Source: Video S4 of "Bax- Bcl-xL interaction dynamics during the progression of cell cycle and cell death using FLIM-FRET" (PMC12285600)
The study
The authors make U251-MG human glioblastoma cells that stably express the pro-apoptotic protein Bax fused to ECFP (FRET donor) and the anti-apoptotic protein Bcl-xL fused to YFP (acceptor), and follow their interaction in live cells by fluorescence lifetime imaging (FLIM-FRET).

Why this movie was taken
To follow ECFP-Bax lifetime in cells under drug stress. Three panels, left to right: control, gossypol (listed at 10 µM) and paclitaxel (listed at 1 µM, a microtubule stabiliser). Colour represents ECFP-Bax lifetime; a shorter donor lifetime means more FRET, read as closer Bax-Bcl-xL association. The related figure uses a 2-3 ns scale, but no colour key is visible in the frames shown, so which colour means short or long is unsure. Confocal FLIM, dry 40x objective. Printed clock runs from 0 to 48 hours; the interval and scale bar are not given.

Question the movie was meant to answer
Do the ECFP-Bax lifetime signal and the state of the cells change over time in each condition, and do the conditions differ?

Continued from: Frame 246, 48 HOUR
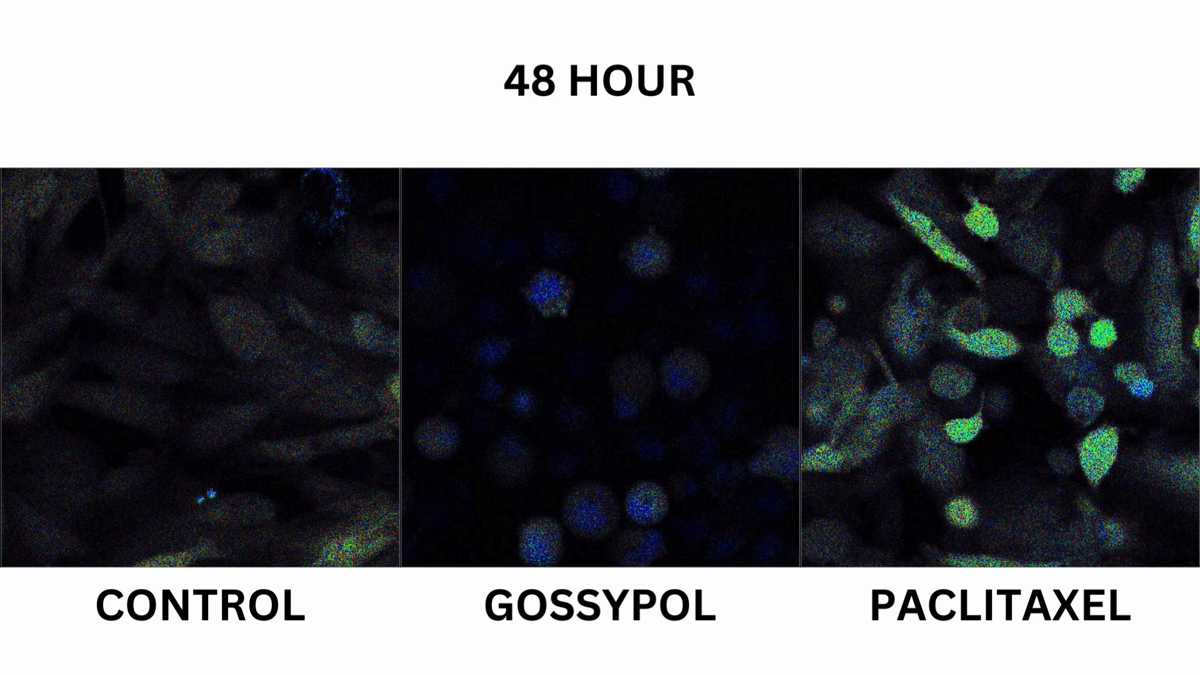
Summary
Bcl-xL normally keeps Bax from permeabilising mitochondria. Gossypol was introduced as a blocker of the Bcl-xL groove, although in carcinoma cells its active isomer acted through NOXA and MCL1 (PMC7464284). Paclitaxel stabilises microtubules, and the resulting mitotic arrest can lead to Bcl-xL inactivation. At 0 hours most cells were intact, with diffuse ECFP-Bax.

Gossypol cells rounded together from about 9 hours, and most were round by 15. Small bodies resembling apoptotic blebs spread at 30-33 hours, and from 36 hours cells faded or disappeared. Part of the sharp thinning at 42-45 hours was probably focus, because several spheres reappeared at 48 hours in their 39-hour places.

Paclitaxel cells stayed mostly attached to 15 hours. The views at 18-27 hours show rounded cells, some blebbing, probably above an attached layer that returned to view at 30. Survivors and dying cells then coexisted to 48 hours.

Control cells stayed spread and became more crowded, through division, migration or field change. Bax clusters were never resolved in cells with clear ECFP-Bax, although the paper's ECFP-Bax movie shows one bright granular, shrunken body that such clusters could resemble.

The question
The movie answers this partly. Cell state clearly differs: gossypol cells round by 12-15 hours and break up from 30, paclitaxel cells are mixed, and controls stay spread.

The lifetime signal also diverges. Compared at equal brightness, gossypol cells drift steadily in one direction: about a quarter of the 30-hour shift is present by 6 hours and about 40% by 12, when they first clearly leave the range of the other groups. Controls show no trend. Paclitaxel cells are level from 3 to 33 hours, then drift slightly the same way at 36-48. Whether gossypol loosens or tightens Bax-Bcl-xL contact cannot be read without a colour key. Granular cells with little ECFP-Bax, seen in all three fields, show a similar lifetime, so autofluorescence weighs more as ECFP fades. Focus changes and single fields limit the comparison, and mitochondrial release was not measured.

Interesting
1. Gossypol cells begin shifting lifetime by 6-12 hours, about when they round and well before fragmentation at 30. Meanwhile their signal doubles by 15 hours, so early loss of ECFP is not the cause. Bax-Bcl-xL contact might change, or drug fluorescence or falling ATP, which shortens CFP lifetime (PMC2974648), might alter the signal. The order is fairly sure, the cause unsure. Test with donor-only cells, unlabelled treated cells, and a cytochrome c or caspase reporter.

2. Several gossypol spheres hold position to 48 hours without fragmenting, about half matching places held at 27 or 39 hours against a tenth by chance. They may be dead but tethered, or alive and stalled before execution. Their persistence is moderately sure, their state unknown. Test with propidium iodide, a mitochondrial potential dye and drug washout.

3. Paclitaxel cells still contract and extend at 39-48 hours. A ragged cell keeps its lifetime while a shrunken body beside it is strongly shifted and another shifts mildly from 33 hours. Survivors may have escaped arrest, and blebbing may not require changed Bax-Bcl-xL contact. The shape changes are fairly sure; the individual fates rest on few cells. Test by tracking H2B-labelled chromosomes with a caspase reporter at shorter intervals.

